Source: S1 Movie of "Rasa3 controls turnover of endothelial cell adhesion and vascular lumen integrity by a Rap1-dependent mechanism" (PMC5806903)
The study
The authors study Rasa3, a GTPase-activating protein that targets the small GTPases Rap1 and R-Ras. They remove or reduce it in mouse endothelium, zebrafish embryos and cultured human umbilical vein endothelial cells (HUVECs), and examine blood vessel formation and cell adhesion.

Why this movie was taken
It is part of a test of endothelial cells in culture, away from blood flow, in an assay where HUVECs can arrange themselves into capillary-like networks. Left panel (siControl): HUVECs given a control siRNA. Right panel (siRasa3): HUVECs given siRNA against Rasa3; which of the two Rasa3 siRNAs is not stated. The images look like transmitted light, with no fluorescent marker. The paper's tube assay seeds cells on Matrigel 48 h after transfection; the movie caption does not name the matrix, but this is probably the same assay. The printed clock runs from 00:00 to 14:30 h; the frame interval is not stated. Scale bars 200 µm.

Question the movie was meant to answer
How do the cells arrange themselves over time in each condition, and does Rasa3 siRNA make any difference?

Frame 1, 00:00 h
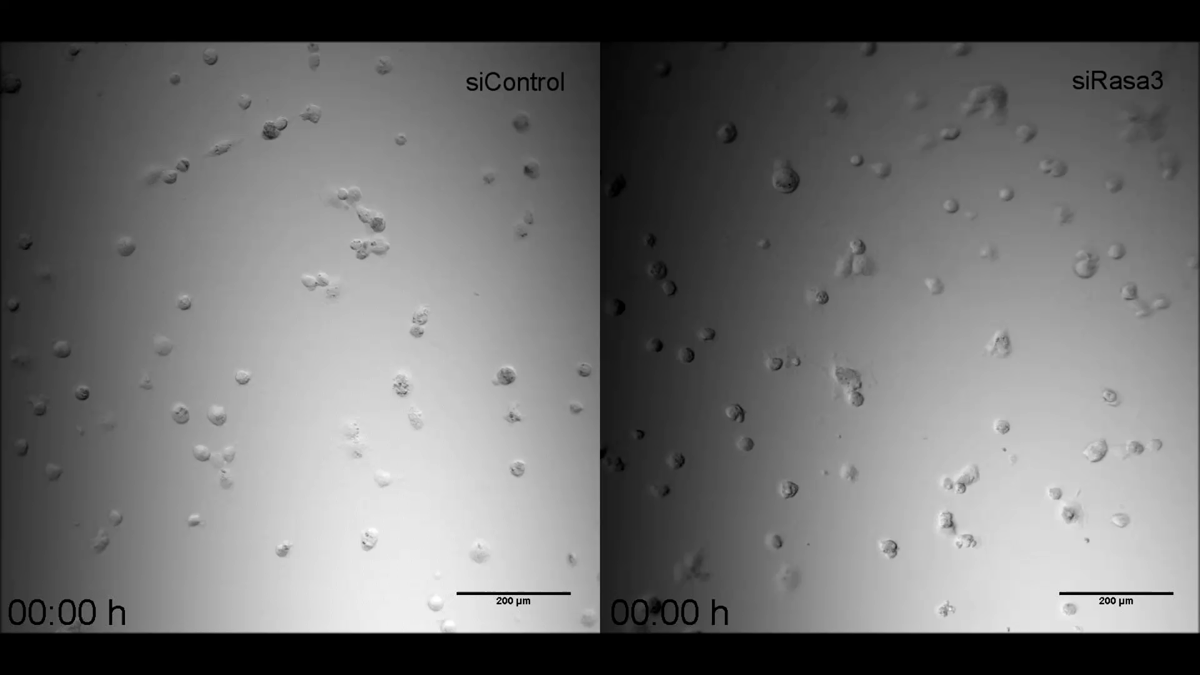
Endothelial cells that have just been seeded are still settling and have yet to build anything. In both conditions most HUVECs are round and separate or in twos to fours, with no cords between them. Those at different focal depths are probably resting at different heights on the gel.

On a basement-membrane gel such as Matrigel, HUVECs normally bind laminin and collagen through integrins, push out actin-driven protrusions, pull on the matrix, and move toward neighbours. They then join through VE-cadherin into cords around open meshes. This requires adhesions that hold under traction yet turn over so cells can move. Rap1 and R-Ras, when GTP-bound, promote integrin activation and junction stability; Rasa3 speeds GTP hydrolysis and switches them off. Depleting Rasa3 should therefore leave these GTPases active for longer, which could help attachment but hinder the release needed to rearrange. The movie shows cell behaviour only, not GTPase activity or knockdown.

Cell density looks roughly similar in the two fields, so both start with comparable material. A few siRasa3 cells already have ragged, flattened edges, with fine processes beside one pair, but one control cell is also elongated. These probably reflect early spreading or small clumps, and one frame cannot establish a difference.

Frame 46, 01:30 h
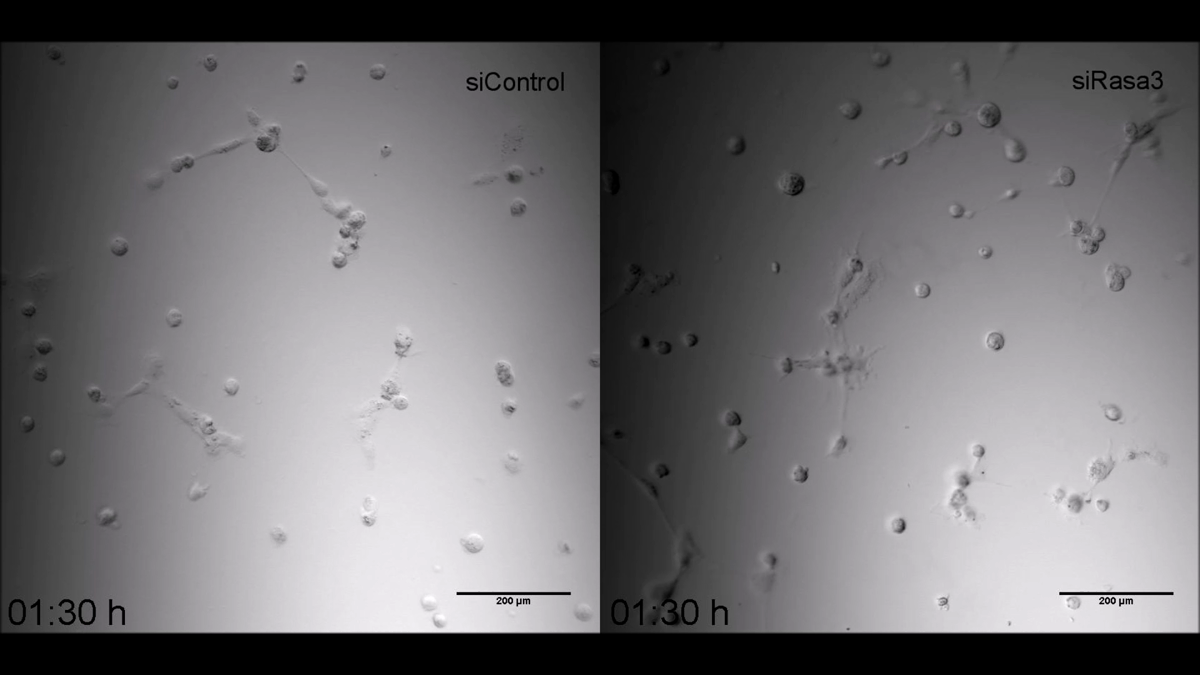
HUVECs in both conditions have gone from settling to attaching, probing and pulling on neighbours, so the first short cords have formed. In siControl, spaced cells link into one upper chain within the first half hour, and by 01:30 this has shortened from roughly 325 to 245 µm. Nearby small groups gather into one compact cluster, and by 01:00-01:30 a thin strand bridges the gap between this cluster and the chain. siRasa3 cells do much the same: a strand links two groups by 00:30, some triplets compact, and a round cell is caught by a thin process and drawn slightly toward its cluster.

Such reach-then-gather behaviour probably reflects actin-driven extension followed by actomyosin contraction, with cadherin contacts holding the cells together. Tension through the gel may also guide them.

The central siRasa3 group sends out many radiating protrusions, confirming that its early ragged edge was active spreading. Control cells spread too, and many cells in both fields remain round. Rasa3 siRNA therefore causes no obvious failure of attachment, protrusion or first contact; any effect on later rearrangement remains untested.

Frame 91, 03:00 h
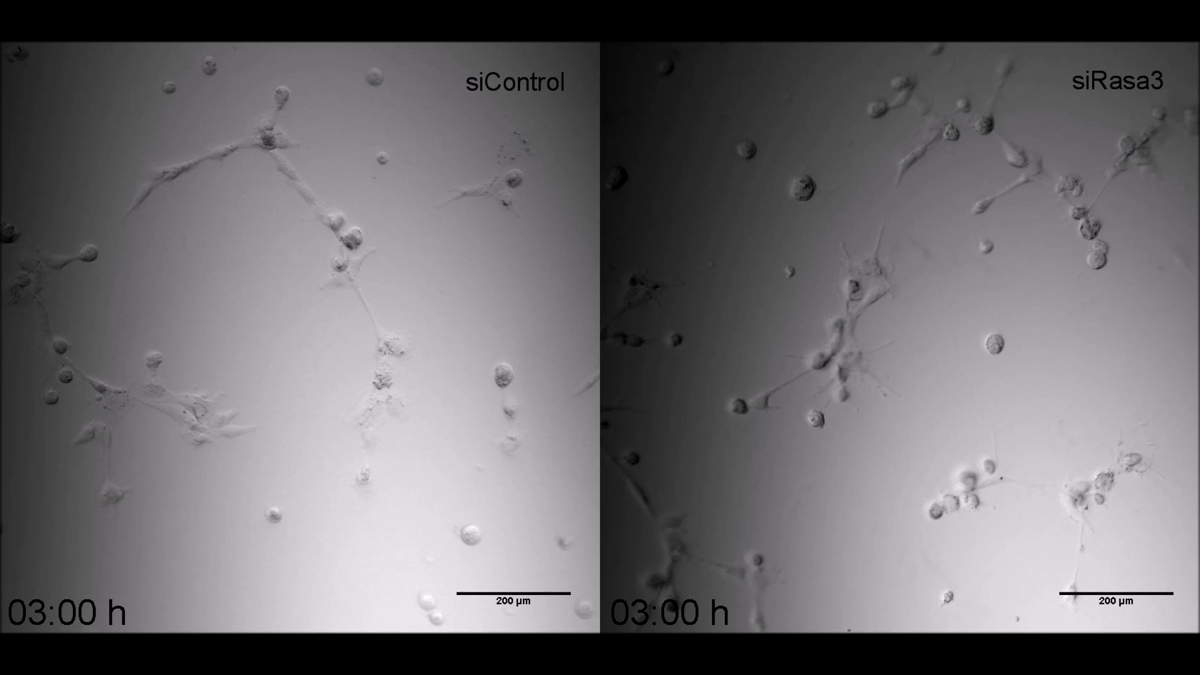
HUVECs in both conditions are now joining small groups into longer structures by the same reach-then-gather behaviour. In siControl, the upper chain's left arm smooths into a slender cord. By 03:00 a thin strand runs from its compact cluster to the central group, so several groups form one long line. The lower-left group also links upward to cells at the field edge. Thin bridges of this kind probably begin as actin-driven processes that stick, then carry tension.

siRasa3 cells bridge and contract too. The central group reels in the cell below it as their connecting process steadily shortens, and by 03:00 it has linked to another cell at its side. One of the two lower clusters catches a round cell by a thin strand at 02:00 and has pulled it in by 03:00. However, the fine strand that spans these two clusters by 02:00 is still faint at 03:00 and has not drawn them together, while the central group keeps many radiating processes. Poor release of adhesions could slow that one contact, but so could chance spacing; control gaps also remain, so a Rasa3 effect is still only a possibility.

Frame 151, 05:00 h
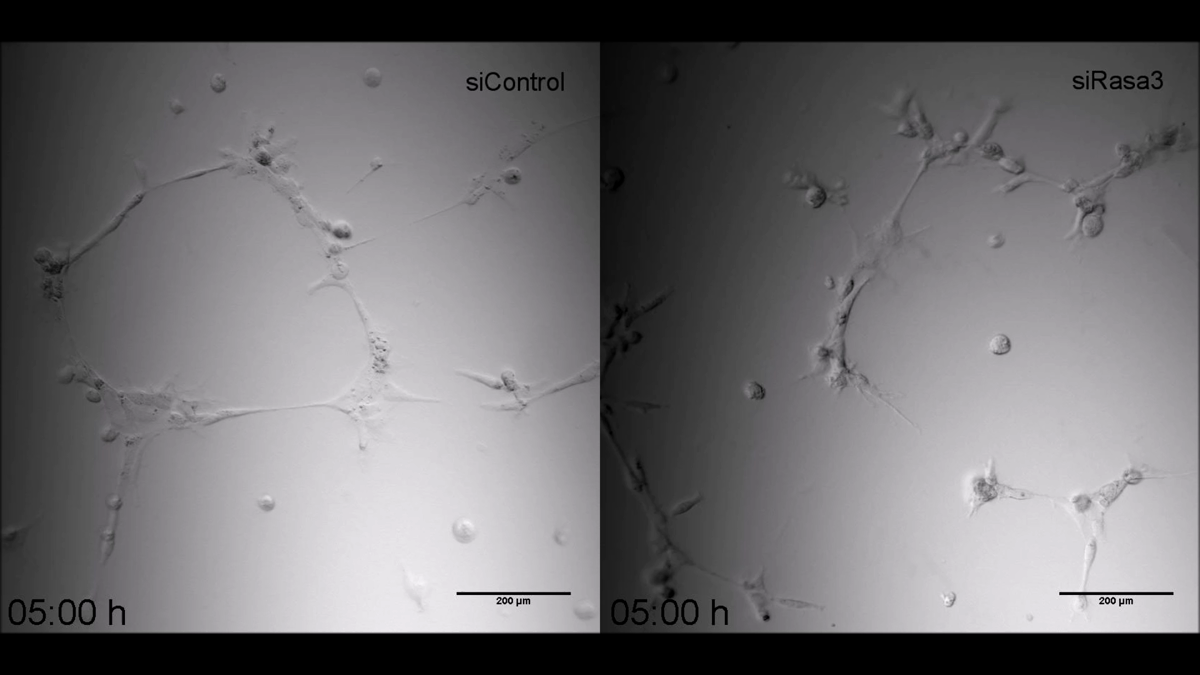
HUVECs in both conditions are now turning chains into the sides of a mesh, but control cells are closer to finishing one. In siControl, the upper arm reaches the cells at the field edge and the lower group meets the central chain by 04:00. This last bridge then straightens into a taut cord, as expected if actomyosin tension is carried through cell-cell contacts. The side along the field edge, joined at 03:00-03:30, parts by 04:30 as its cells pull toward opposite nodes, and only a thin strand spans it again by 05:00. One polygon is thus barely enclosed, and a neighbouring pair has met the chain through a long process.

siRasa3 cells join the central group to the upper chain by 03:30, then align into a smooth arc. The lower left cluster compacts and spreads along its once-faint strand, which weakens my earlier suggestion of poor release there. Another tethered cell loses its link and stays round. The central group's long process persists and lengthens but has not reached the lower cluster, leaving the arc open. This could be impaired remodelling or simply a wider gap.

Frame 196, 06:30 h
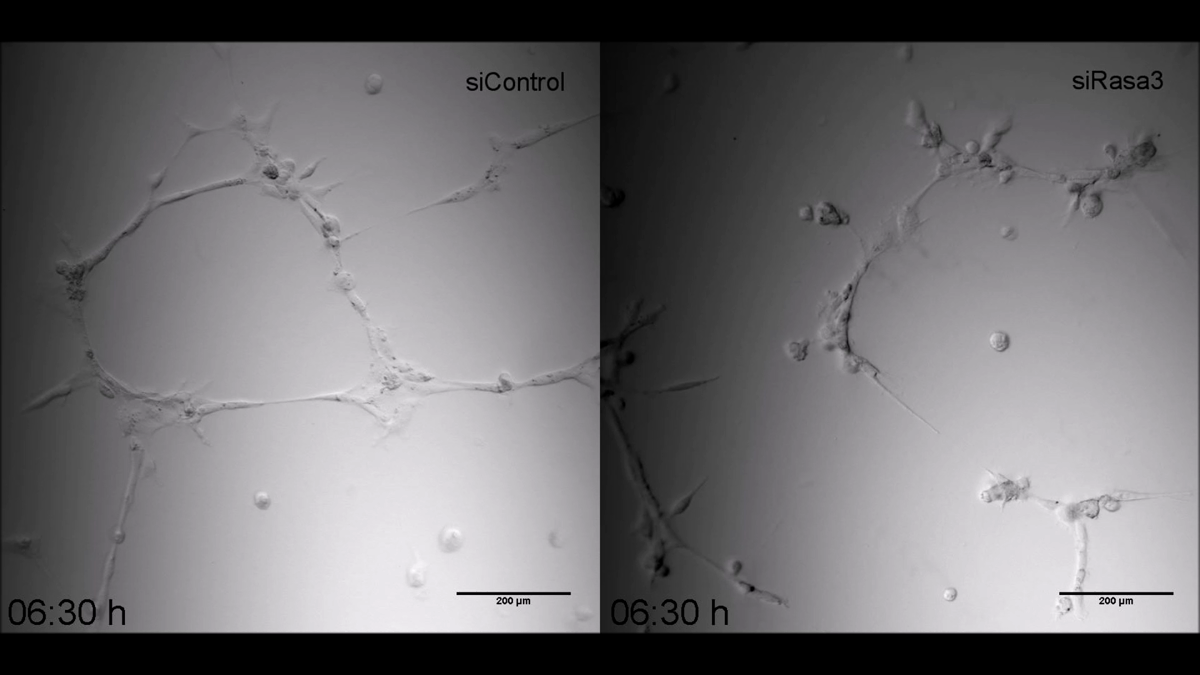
HUVECs in both conditions are still gathering, but control cells now secure a closed mesh. In siControl, the strand on the polygon's outer side becomes a definite cord by 06:00, so all sides are joined. The lower corner reaches the group beside it by 05:30, and that bridge then straightens into a cord running to the field edge. The polygon loses only about a tenth of its area and a slender side loop appears along its top, suggesting that existing junctions bear tension while new links form. The neighbouring pair keeps its long process, but a faint thread is still all that joins it to the chain.

siRasa3 cells still contract and recruit: a round cell is drawn steadily to the arc, with a fine tether visible at 06:00, and the arc's cells bunch together. Yet the long process, though its tip advances by tens of micrometres, gains little on the lower cluster, which pulls in toward its own neighbours. Persistent adhesion could favour such stable, unproductive processes, but retraction of the target also explains the open gap.

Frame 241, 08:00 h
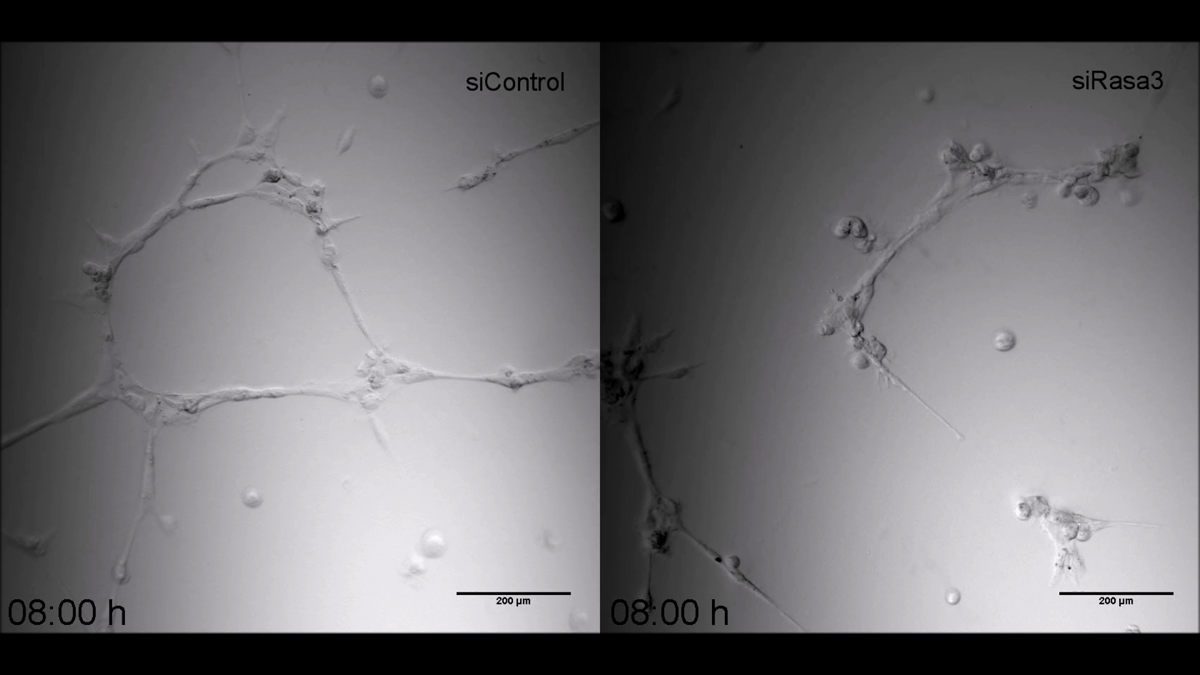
HUVECs in both conditions are consolidating more than joining up, and contraction now costs links as well as strengthening them. In siControl, the polygon survives, although one flank thins almost to nothing at 07:00 before a thin, taut bridge is restored by 07:30. Its lower corner extends a cord to the field edge and the side loop thickens. The downward cord withdraws from the field edge, and the neighbouring pair's thread gives way after 07:00, so the pair pulls back. Control connections also fail, probably where traction exceeds adhesion.

siRasa3 cells clearly remodel: the arc straightens into a thicker cord, absorbs the round cell at its side and bunches into clumps. The left group now sends a fine thread more than 100 µm long to the arc by 07:00, arguing against a general block to extension or contact, and it is still thin at 08:00. The long process narrows the gap to the lower cluster to about 90 µm at 07:30, then both sides pull back, widening it to roughly 140 µm. Imbalanced contraction and adhesion after Rasa3 siRNA could contribute, but so could local spacing.

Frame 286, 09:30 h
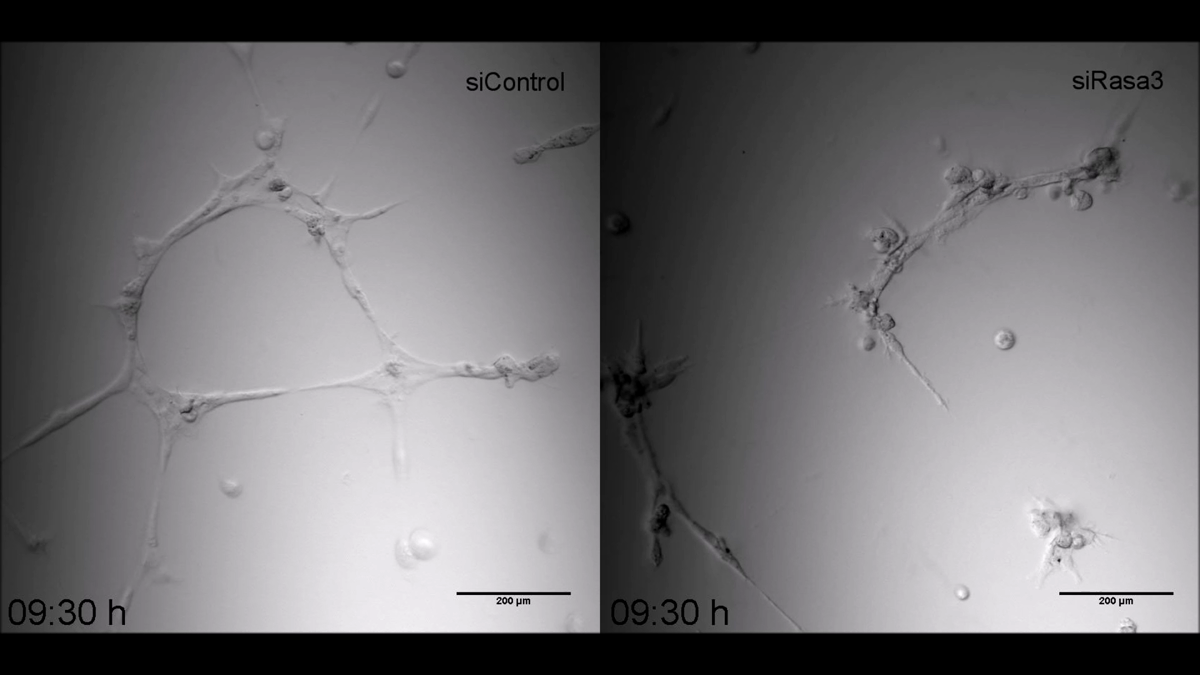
HUVECs in both conditions now pull hard on what they have built, and only links inside the control's closed loop tolerate it. In siControl, the polygon loses roughly 15% of its area without breaking: its side loop merges into the main cord, its cells gather at the corners, and thin, straight cords are left between them. Arms outside the loop fare worse. The neighbouring pair, having lost its thread, recoils by roughly 140 µm into a blunt end, and the outward cord detaches from cells at the field edge by 09:00 and thickens. Even so, the lower cord reaches the field edge again and another corner lengthens a downward process.

siRasa3 cells contract without closing a mesh. The open arc shortens from both ends, its cells bunch, and the round pair beside it is drawn against the cord. The thread to the left group survives but does not thicken. The long process backs off by roughly 50 µm, while the lower cluster loses its outward process and compacts, widening the gap. Prolonged Rap1/R-Ras activity could limit such contacts, but control arms without a partner recoil as well, so this stays tentative.

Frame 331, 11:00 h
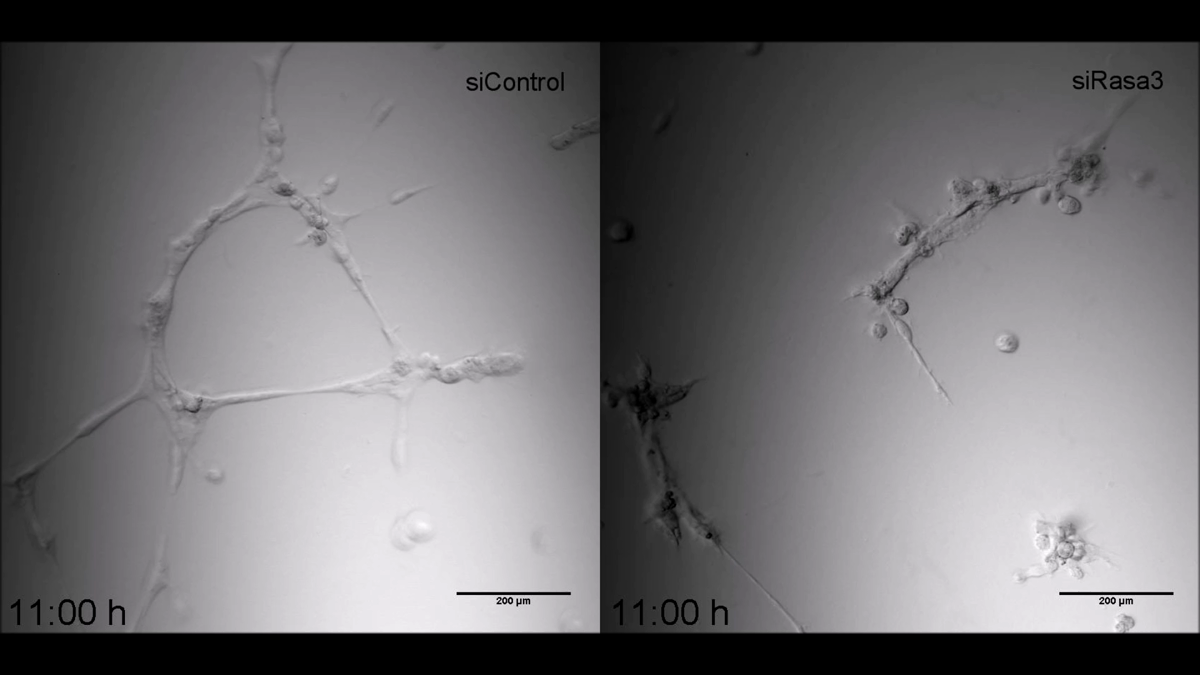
HUVECs in both conditions are now mostly maintaining and tightening what they have, and control cells still add to their network while doing so. In siControl, the closed polygon narrows as one side is drawn inward by roughly 40 µm, yet no side breaks, suggesting that its junctions hold under shared tension. A round cell above the top corner is absorbed as the cord there thickens. The outward cord also pulls its edge contact into view, where it now joins another group. The blunt, detached arm keeps shortening, the side sprout's end cell is left on only a faint thread, and the downward cord thins in its middle almost to nothing by 11:00.

siRasa3 cells keep their arc but gain no link to the lower cluster, which remains compact and isolated. The fine thread to the left group can still just be made out, unreinforced, with a spike at each end. Several rounded cells stay perched on the arc instead of flattening in. The other cord shortens and bunches, its outward strand now thin and taut. A bulge near the base suggests that the "long process" is probably one elongated cell; its tip has stalled. Altered adhesion turnover fits, but so does distance.

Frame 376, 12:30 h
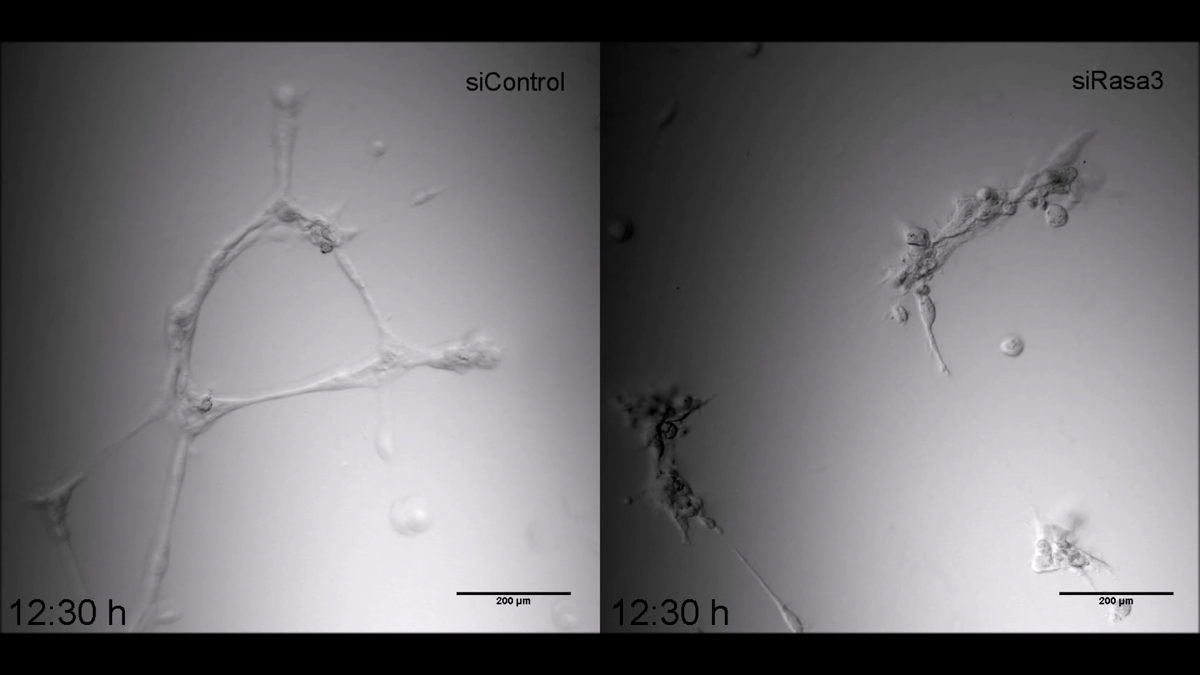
HUVECs in both conditions keep contracting, and the weakest outer attachments now give way while the control loop holds. In siControl, the polygon's left side is drawn inward by roughly 40-50 µm without any side breaking. The top arm lets go beyond the field edge by about 12:00 and recoils into a rounded end, and a nearby elongated cell rounds up at the same time. The lower-left cord thins as its outer node is hauled toward the polygon, whereas the downward cord, almost parted at 11:00, is whole again by 11:30 and straightens into a taut strand. The side sprout's link to its end cell thickens by 12:00, then thins back to a faint thread.

siRasa3 cells shorten their open arc from both ends: the outer strand retracts and cells crowd at the free corner, with rounded cells still perched there. The "long process" now has a distinct cell body, supporting a single elongated cell, and its tip retreats by about 50 µm. The second cord bunches while its thin tether draws a cell into view, so some contacts do bear tension. Poor adhesion turnover could favour clumping over network closure, but contraction without a closed loop would look similar.

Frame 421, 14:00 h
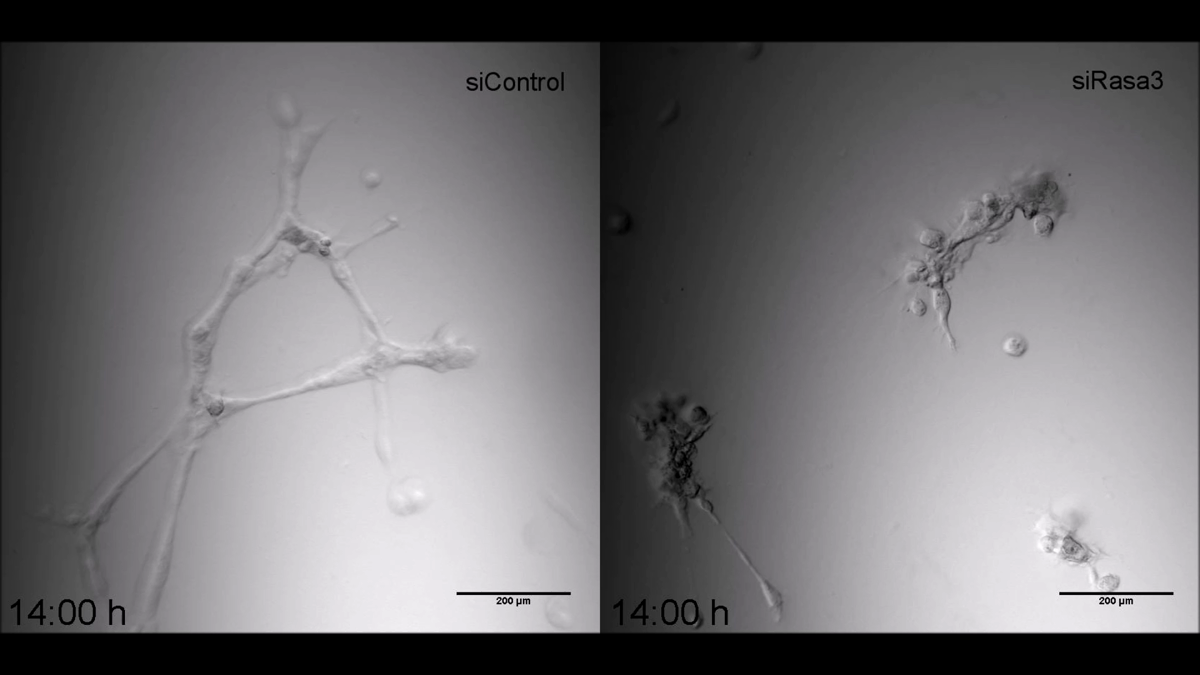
HUVECs in both conditions continue to contract, but in control cells this reinforces a connected network, while siRasa3 cells gather into separate clumps. In siControl, the polygon's left side is drawn in by roughly another 30 µm and no side breaks. The lower-left cord thickens by 13:30 as its outer node is hauled in, probably because cells bunch along it. Control cells also keep probing: the side sprout's thread to its end cell thickens by 13:00 and still holds, the recoiled top arm forks into two tips, and the downward process and a pair of round cells draw together, although blur leaves that contact uncertain.

siRasa3 cells withdraw the spike at the arc's free corner by 13:30 and pile up there. The single elongated cell's tip retreats by about 40 µm, and the left cord condenses into one mass. The fine thread between this mass and the arc, still faintly visible at 13:00, can no longer be made out by 14:00. The left mass's tether still pulls its end cell inward, and the lower cluster draws in a round cell, so cohesion and force persist. Impaired adhesion turnover fits, but so does contraction without a closed loop.

